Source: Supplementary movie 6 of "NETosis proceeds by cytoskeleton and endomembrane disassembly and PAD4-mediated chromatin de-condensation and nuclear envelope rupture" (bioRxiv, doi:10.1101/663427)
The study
The authors film live human and mouse blood neutrophils (PMN) and neutrophil-like differentiated human HL-60 cells (dHL60), stimulated to undergo NETosis, the release of DNA to the cell exterior, and follow labelled organelles and cytoskeleton.

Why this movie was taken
To follow nuclear envelope markers and DNA together. Three rows, each a separate recording: dHL60 with Lap2β-mEmerald (inner nuclear envelope protein; labelled Lap2B); dHL60 with ER-mEmerald (ER, continuous with the outer nuclear membrane); human PMN (Hm PMN) with ER-Tracker Red dye. Columns: DIC; marker in grey; overlay of marker (green) and SiR-DNA (red). DIC and spinning-disk confocal, 3 µm above the coverslip. Ionomycin (4 µM) is added when "+Ionomycin" appears. Intervals: 1 min (top, middle), 2 min (bottom). Printed clocks differ: -7 to 56, -2 to 61 and -10 to 116 min; zero is a cell-surface reference event, not drug addition. Scale bars 5, 5 and 10 µm. Arrowheads are authors' annotations.

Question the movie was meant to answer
What happens to the nuclear envelope and ER markers and to the DNA after ionomycin, when, and where?

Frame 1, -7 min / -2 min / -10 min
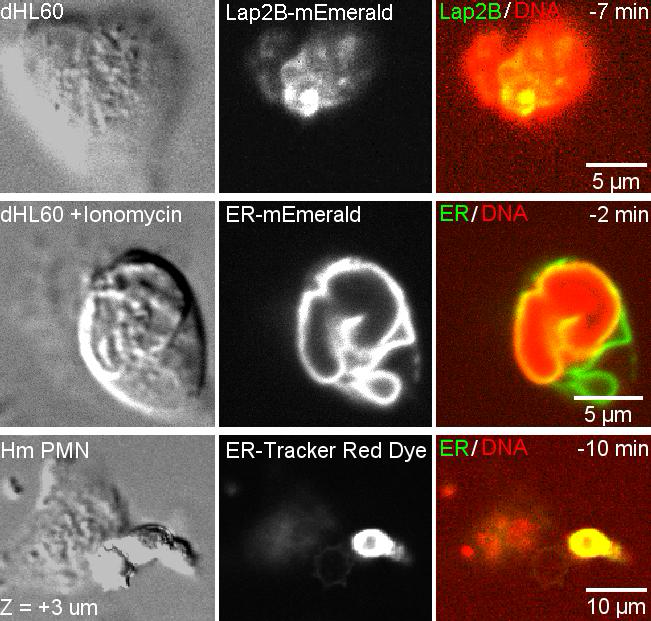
Neutrophils carry a folded, lobed nucleus whose double membrane holds compact chromatin. The inner membrane, where Lap2β tethers lamina and chromatin, joins the outer membrane at the pores, and the outer membrane continues into the ER. Ionomycin carries calcium into the cell; other work shows that this activates PAD4, which citrullinates histones and loosens chromatin (PMC6817590, PMC3463874). To leave as a NET, DNA must then pass the envelope, the cytoplasm with its ER, and the plasma membrane, so the experiment asks how these barriers fail and in what order.

The envelope still appears to contain the DNA in the ER-mEmerald dHL60 cell, although ionomycin is already present: an unbroken rim follows the deeply indented nucleus, DNA fills it to the edge, and ER loops occupy the cytoplasm beside it. The Lap2β cell, not yet treated, has patchy signal over a lobed nucleus with one bright focus, probably envelope folds or a section grazing the nuclear surface, so rim continuity cannot be judged. The untreated human PMN is spread and flat, so at 3 µm above the coverslip its ER dye and DNA lobes are dim and probably lie partly below the plane. The compact body beside it, intense in both channels and elongated in DIC, is probably another neutrophil and shouldn't be read as this cell's response. A small scalloped, DNA-free cell also touches the PMN before any drug.

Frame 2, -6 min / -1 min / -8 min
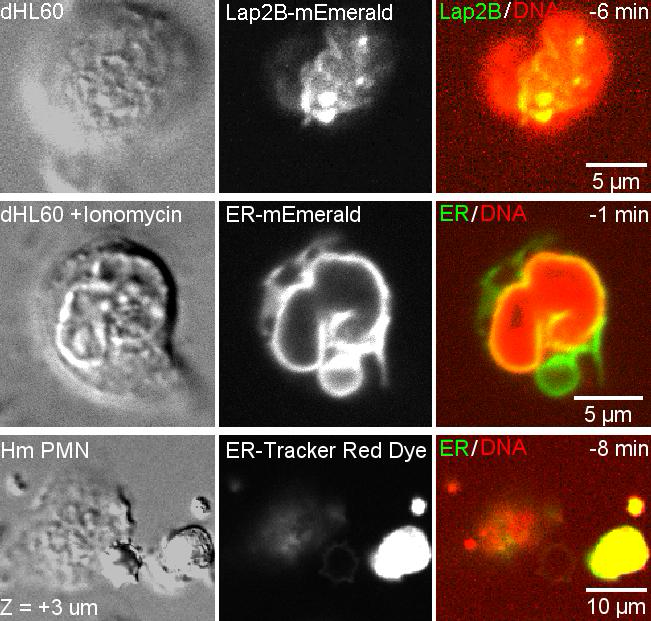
The ER-mEmerald dHL60 cell swells at its edge and rearranges its ER around a nuclear envelope that still holds. Within a minute its outline widens by roughly 1.5 µm and a pale, organelle-poor zone about 2 µm wide opens between the granular core and the new edge, probably as plasma membrane lifts away or the cell rounds after calcium entry. At the same time the angular ER sheet beside the nucleus opens into a short prong, the adjoining ER loop becomes a rounder ring pressed against the envelope, and new strands come into the section on the opposite flank. Raised calcium is known to break ER networks into vesicles in other cells (neurons, PMC2668765), so the ring may be an early sign of vesiculation. However, a ring was already present a minute ago, and movement through the focal plane could also explain the change. The rim remains continuous around both lobes, and no DNA extends past it, so this barrier has not visibly failed.

The untreated Lap2β nucleus shows sharper foci over the same lobes, probably from movement or focus. The untreated PMN is little changed. The intense body beside it has shifted away and looks larger, with a smaller one nearby, supporting its separateness from this cell.

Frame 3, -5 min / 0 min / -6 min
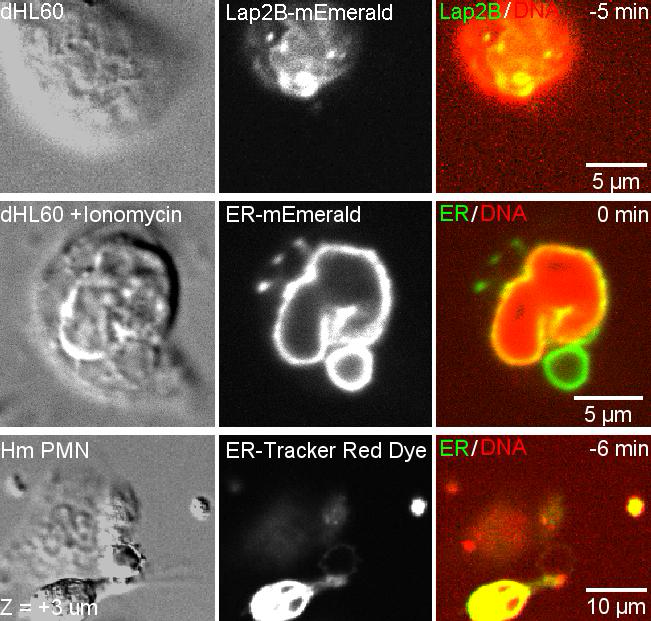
The ER of the ionomycin-treated dHL60 cell is breaking up while its nuclear envelope holds. The strands on one flank are now a few separate puncta, the prong opposite is gone, and the ring against the nucleus has become a clean, closed circle about 3 µm across, which could be a rounded piece or a cisterna cut across. Losing tubules to separate puncta within a minute fits calcium-driven vesiculation better than focal drift, strengthening the earlier suspicion, although one optical section cannot prove the pieces are disconnected. The ER-mEmerald rim stays unbroken around both lobes and holds the DNA, so peripheral ER is remodelling before the continuous outer nuclear membrane visibly fails. Clock zero falls here: in DIC the pale zone persists and now also rises over the top of the cell, but individual shed vesicles are not resolved.

The untreated Lap2β nucleus moves and looks rounder, its foci persisting, probably as the cell crawls. The intense body near the PMN, if the same one, has travelled roughly 20 µm in 2 min and trails a tail, which fits a migrating neutrophil passing by.

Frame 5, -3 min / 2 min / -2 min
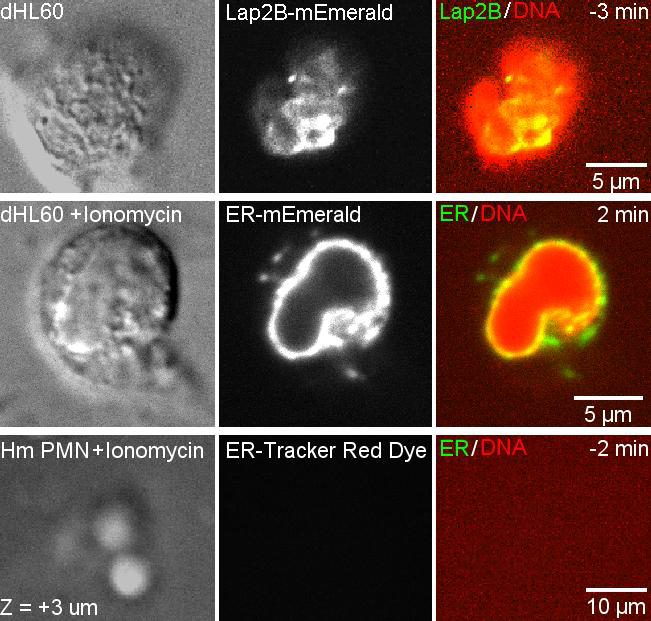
The ER of the ionomycin-treated dHL60 cell continues to fragment, and its nucleus is now losing its lobed shape. The perinuclear ring gives way to a bent strand and then to small patches and puncta, so it was probably a loop or cisterna in cross-section, although movement through the section could contribute. In another recording from this study, nearer the coverslip, dHL60 ER also turns from a network into puncta within minutes of ionomycin. The cell's internal DIC relief drops between 0 and 1 min and stays low, so nuclear outline and organelles stand out less. That fits loss of some dense cytosol through a leaky surface, or dilution by swelling, while the outline stays closed. The lobe beside the indentation shortens and the nucleus becomes bean-shaped, with broken-looking ER-mEmerald patches in the cleft. The far rim turns slightly beaded, perhaps as adjoining ER vesiculates. Weakening lamina or cytoskeletal support, or chromatin change, could round the nucleus, but none is measured here. The DNA stays inside, though the cluttered cleft prevents judging continuity there.

The untreated Lap2β nucleus also changes its lobes as it moves, so shape alone isn't evidence of NETosis. The PMN has just received ionomycin but is badly defocused; its missing signals don't show loss of ER or DNA.

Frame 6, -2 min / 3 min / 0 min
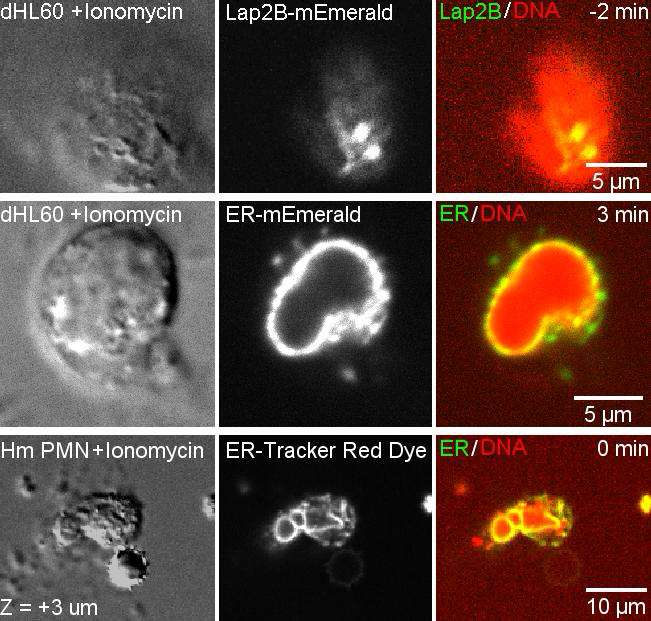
The ER-mEmerald dHL60 nucleus keeps rounding while its envelope still holds: the cleft becomes shallower, and the ER patches that filled it now lie closer to the rim. The DNA section is no wider than before, so a relaxing lamina or lost cytoskeletal pull explains this at least as well as chromatin swelling. Few ER puncta remain in the cytoplasm, and DNA stays inside the beaded rim.

The human PMN, about 2 min after ionomycin appeared, has drawn in from its spread shape and rounded up, bringing a still-lobed nucleus into the section. ER-Tracker outlines two small round lobes and a larger DNA-filled region, with strands and puncta around it, so ER and envelope were not lost. The cell's clock zero falls here, and DIC shows particles on the ground it vacated, possibly shed vesicles or retraction remnants. The small DNA-positive spot beyond the end lobe lay in nearly the same place before the drug, so it is probably debris, not escaped DNA. The adjacent scalloped sphere, faintly ER-Tracker-edged without visible DNA, was also there before ionomycin and is probably an erythrocyte.

The Lap2β cell has just received ionomycin but is defocused, so its blurred DNA and two foci don't show a response.

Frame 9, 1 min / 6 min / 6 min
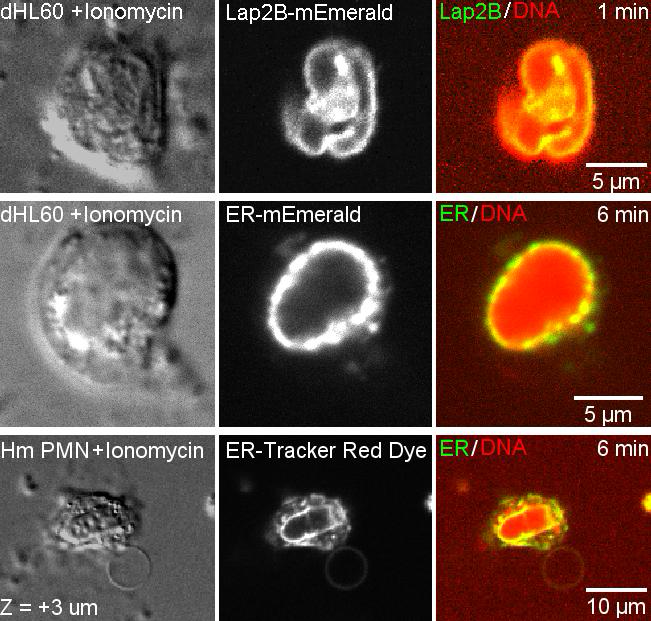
Both ER-marked nuclei lose their lobes while the envelope still surrounds the DNA. In the ER-mEmerald dHL60 cell the cleft closes mostly over the first two minutes, leaving an oval nucleus with a beaded rim; almost no cytoplasmic ER remains in section. In the human PMN, the separate lobes draw together into one elongated, ER-Tracker-bounded body, with ER puncta and small rings around it. The dHL60 DNA section shrinks slightly as it rounds, so the nucleus is probably becoming taller and more spherical as lamina or cytoskeletal restraint relaxes; chromatin swelling could contribute, and lobe fusion isn't resolved.

The Lap2β nucleus comes into sharp section only between 0 and 1 min, as DIC shows its cell changing from a spread, grainy shape to a compact, rounded one, so rounding probably lifts the nucleus into the plane. It remains folded: inner membrane outlines its lobes and lines deep infoldings, with DNA inside. The earlier foci were therefore probably folds.

The sphere beside the PMN behaves like an erythrocyte: DNA-free and already scalloped before the drug, it turns smooth by 4 min and loses DIC contrast by 6 min while its faint outline persists. That fits swelling followed by lysis to a ghost, probably from ionomycin.

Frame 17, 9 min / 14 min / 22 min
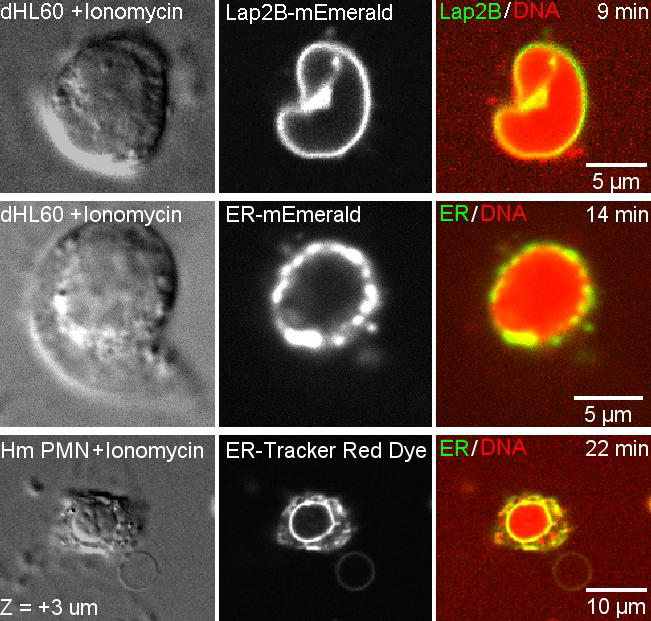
All three nuclei are now losing their folds, and their envelopes still hold the DNA. The Lap2β nucleus unfolds mostly within the first three minutes: inner lobes and infoldings merge into a smooth bean with one cleft, where a bright patch is probably envelope seen face-on. DNA fills it more evenly, which fits loosening chromatin, though the sharp section shrinks by roughly a tenth, so folded membrane is probably being opened out as the nucleus rounds rather than stretched. The PMN nucleus rounds more slowly into a near-sphere about 7 µm across, with a continuous ER-Tracker rim amid vesicle-like ER.

In the ER-mEmerald cell, the nuclear section also shrinks by about a tenth as the oval becomes round, and the beaded rim breaks gradually into separate spots with dim gaps and one large patch. Because the DNA edge stays smooth there, ER and perhaps outer membrane are probably vesiculating over a still-closed inner barrier. The unbroken Lap2β rim is compatible with that, but it belongs to another cell. The pale zone that opened early between the organelles and this cell's edge persists in DIC, so the swollen surface still encloses the cell.

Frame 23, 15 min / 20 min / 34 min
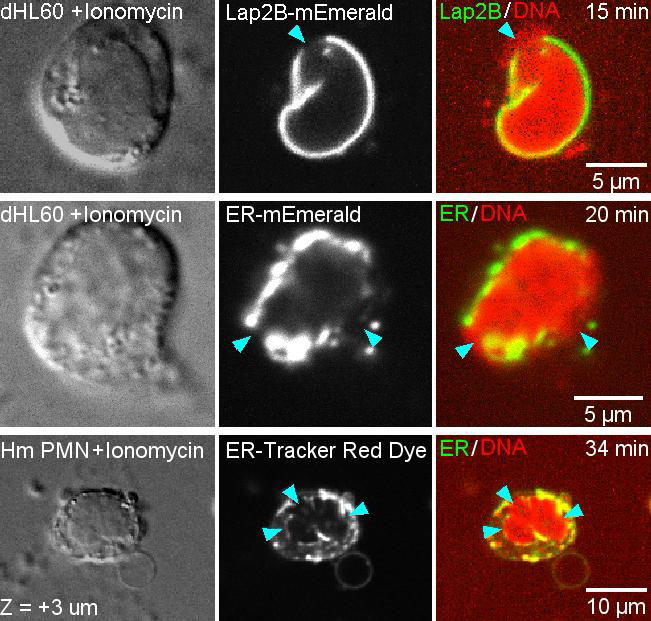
The nuclear envelope now ruptures in all three cells, and decondensing chromatin pushes out into the cytoplasm. The Lap2β rim stays closed until 13 min, then opens at the tip of one lobe. By 15 min the gap is about 2 µm wide and diffuse DNA bulges through it, while the rest of the inner membrane remains smooth. That fits local tearing better than mitotic-style dispersal, probably from chromatin swelling against a weakened lamina, though neither is measured.

The ER-mEmerald rim is steady until 17 min, then opens at two sites beside earlier dim gaps. Its edges part within two minutes and DNA spreads between them, supporting an inner barrier that held until then. In DIC, granular material fills the formerly clear zone.

The PMN's spherical nucleus loses its shape between 24 and 26 min, about 28 min after ionomycin. DNA bulges between the breaks, leaving ER-Tracker-positive strands, probably envelope remnants. DNA is still within each cell's outline, so this is nuclear release, not yet extracellular NET release.

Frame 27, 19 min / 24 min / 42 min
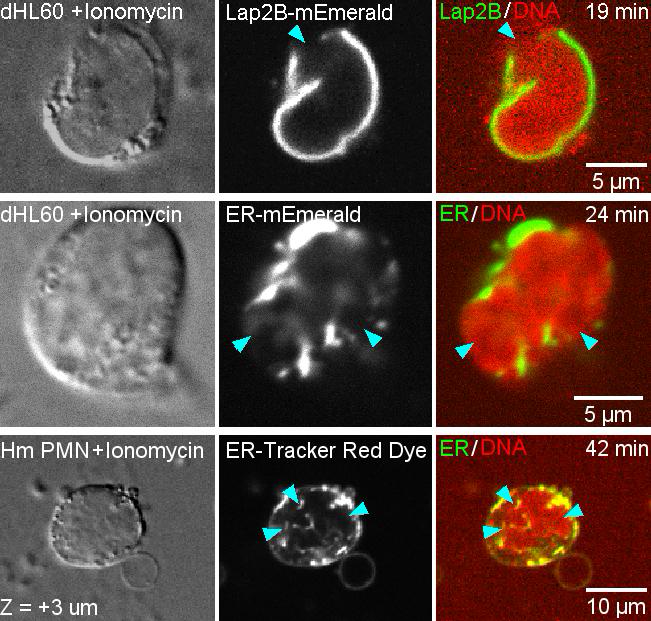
Chromatin keeps spreading from the ruptured nuclei, filling the cytoplasm in both ER-marked cells. In the ER-mEmerald cell, DNA expands through both openings within about two minutes, then nearly reaches the cell margin. ER gathers into a bright cap and peripheral patches, while the fragments between the openings narrow and lie within the DNA. Expanding chromatin probably pushes the membranes aside and surrounds some of them.

The PMN passes through the same stage more slowly, mostly after 38 min: DNA dims as it spreads, ER-Tracker-positive pieces are left inside it or against the cell edge, and the cell rounds while its section grows by roughly a tenth.

The Lap2β envelope instead stays largely coherent. Its tear widens to roughly 3–4 µm and DNA inside dims, consistent with decondensation and leakage through one opening, although bleaching could contribute. Between 18 and 19 min this cell abruptly draws in, its bright and dark DIC edges thin, and the envelope kinks beside granular cytoplasm. A one-minute loss of contrast and volume fits sudden leakage of cytosol through a permeable plasma membrane, here after the first nuclear tear, though no permeability dye tests it. No cell yet shows clear extracellular DNA.

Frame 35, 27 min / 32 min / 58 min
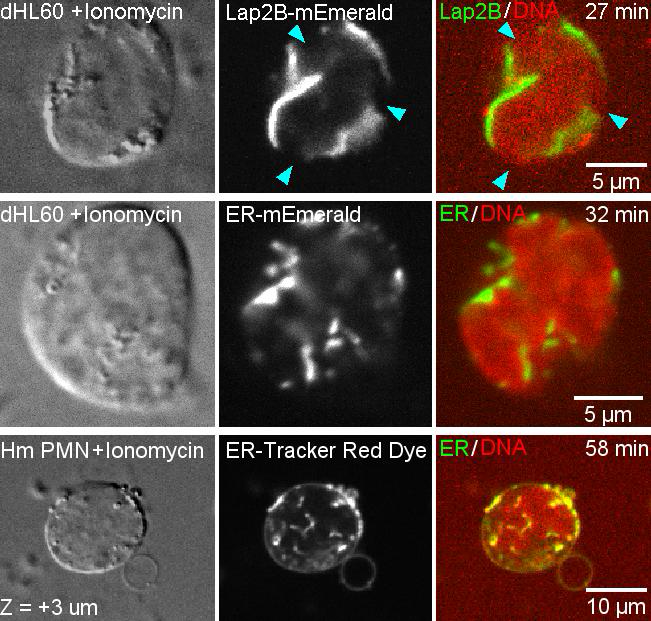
The Lap2β nuclear envelope is breaking up in steps. After the first tear, the opposite rim thins by 22 min and parts about a minute later; a third gap appears at the rounded lower lobe by 26 min, and both new gaps widen. The flap between them becomes a broad, hazy sheet, probably membrane tilting face-on. Fresh tears after an opening existed suggest weakening of the lamina itself, although swelling, gel-like chromatin could still strain it. Lap2β stays on smooth, bright pieces, favouring rupture over mitotic-style dispersal into the ER. DNA passes the gaps and dims as it spreads, reaching the cell edge beside the second gap by 27 min.

In the ER-mEmerald cell, DNA remains spread while ER condenses into short strands. The bright ER cap vanishes between 25 and 27 min, perhaps leaving the section, so loss isn't established. The PMN rounds and its section grows by about a fifth; its curved ER-Tracker fragments barely move within the DNA, as if held by a chromatin gel. In other human neutrophils, chromatin that fills the cell swells against the plasma membrane and rounds it (PMC6138659), which could explain this growth. DNA remains within each cell, so the plasma membrane probably still contains it, even where it may leak small molecules.

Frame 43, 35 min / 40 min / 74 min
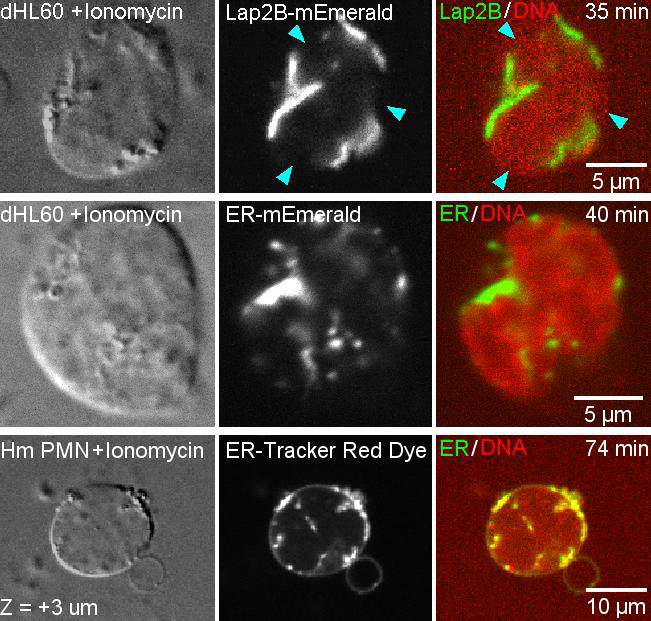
Chromatin finishes filling the human PMN, and envelope and ER remnants are sidelined. Until the mid-60s of minutes, a hazy ER-Tracker-rich pocket along one side holds clearly less DNA than the interior. By 72–74 min DNA there matches the rest and reaches the edge nearly all round, although some ER haze remains in the pocket; bright ER clumps lie mostly at the margin with only a few slivers inside. My chromatin-gel idea is weakened, because several internal fragments have now shifted or left the section. The thin ER-Tracker line around the cell is probably dye in the plasma membrane, since the erythrocyte ghost shows it too. Both also appear in the DNA channel, so signal at the bright marginal clumps is probably bleed-through, not concentrated DNA. The outline looks closed with DNA inside, so the surface barrier still appears to hold.

In the ER-mEmerald cell, strands pinch into puncta while a bright wedge grows in the DNA cleft, mainly after 36 min. ER is probably collecting there, or a cisterna is entering focus.

The Lap2β cell keeps its main envelope sheets, but one shortens beside the lower gap, suggesting slow retraction or further breakage. That cell's lower edge extends modestly, consistent with swelling, and no cell shows clear extracellular DNA.

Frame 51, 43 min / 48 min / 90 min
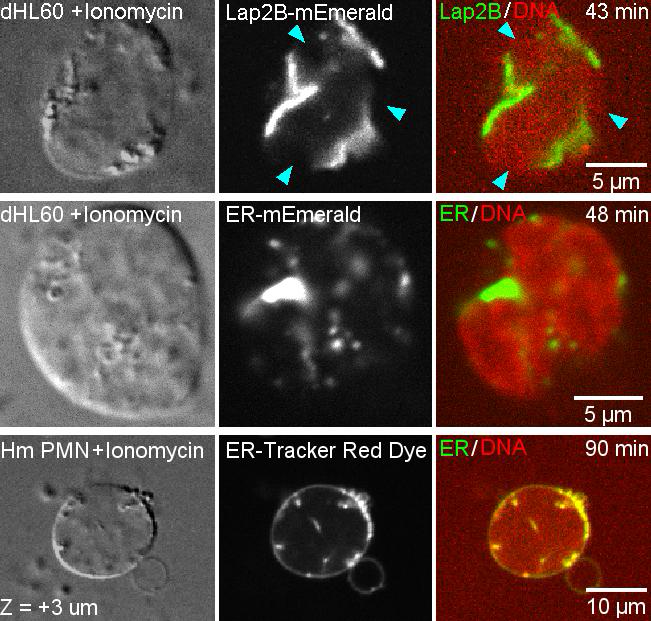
The three cells have settled into a slow holding stage, with nuclear barriers open and the plasma membrane apparently still confining the DNA. In the human PMN, about 92 min after ionomycin appeared, DNA is spread almost evenly inside a closed, round outline. ER-Tracker clumps along one side shrink gradually, mostly after 76 min, leaving a smoother line around the cell. ER remnants may be flattening against the plasma membrane, breaking down or leaving the section.

In the ER-mEmerald cell, the wedge in the DNA cleft thickens into a compact mass while nearby strands fade, and DNA barely moves. ER is probably still collapsing into the space chromatin hasn't entered, though a change of focus could contribute.

The Lap2β fragments persist with their gaps open. The lower sheet becomes less hazy and grows a faint spur along the former rim, so tilting through the section now explains its earlier shortening better than progressive breakage. Long-lived sheets again argue against mitotic-style dispersal.

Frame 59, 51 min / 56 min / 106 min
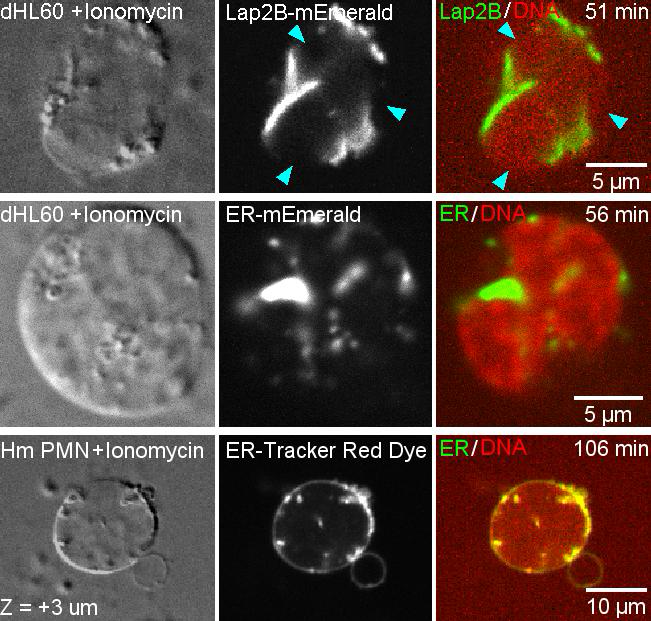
The three cells stay in the holding stage: little DNA redistributes, which suggests chromatin has spread as far as its own swelling takes it and the plasma membrane now sets the limit. In the human PMN, more than 100 min after ionomycin, DNA remains even within a closed outline. An ER-Tracker clump extends slightly inward from the margin while an internal strand shortens, so my idea that ER remnants steadily flatten or break down there is weakened.

In the ER-mEmerald cell, two hazy spots within the DNA become one sharper rod, mostly after 53 min. A membrane sheet probably tilts into the section, although fusion is possible; the ER mass in the cleft persists.

The Lap2β gaps stay open. The strip opposite the forked fragment separates further at a thin waist it already had, and the lower sheet grows more notched, suggesting slow local breakage or warping. That cell's DIC edge weakens beside the gap between these two pieces, whereas its lower margin stays visible. Dim DNA still ends near the former edge there, so the plasma membrane may be thinning or leaking, but rupture isn't established.

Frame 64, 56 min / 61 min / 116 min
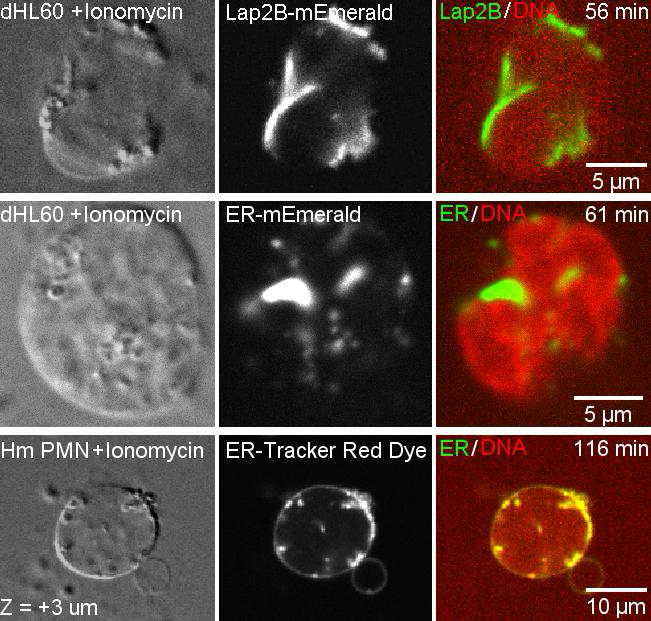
The three cells end the recording still in the holding stage, with their nuclear envelopes open for good and DNA spread through the cell interior but not clearly released. In the human PMN, nearly two hours after ionomycin appeared, DNA still fills a closed outline, so in this cell the plasma membrane outlasts nuclear rupture by about 90 min.

In the ER-mEmerald cell, the DNA signal brightens by about a fifth over these five minutes without spreading, while the cell's DIC edge fades further. The surface may be becoming leakier and admitting more SiR-DNA dye; a change of focus could contribute, though ER signal stays steady. The ER mass in the DNA cleft becomes more concave where it faces chromatin, probably moulded by the swollen DNA, while a patch at the DNA margin shrinks to a punctum within about two minutes.

The Lap2β gaps don't reseal. The strip opposite the forked fragment separates more clearly, while the lower sheet's spur recedes, which favours membrane tilting over regrowth. Bright inner-membrane pieces persist over 40 min after the first tear, supporting rupture and fragmentation rather than mitotic-style dispersal. The DIC edge beside the gap between those pieces is now barely visible, but dim DNA shows no clear outflow there, leaving this cell's surface integrity unresolved.

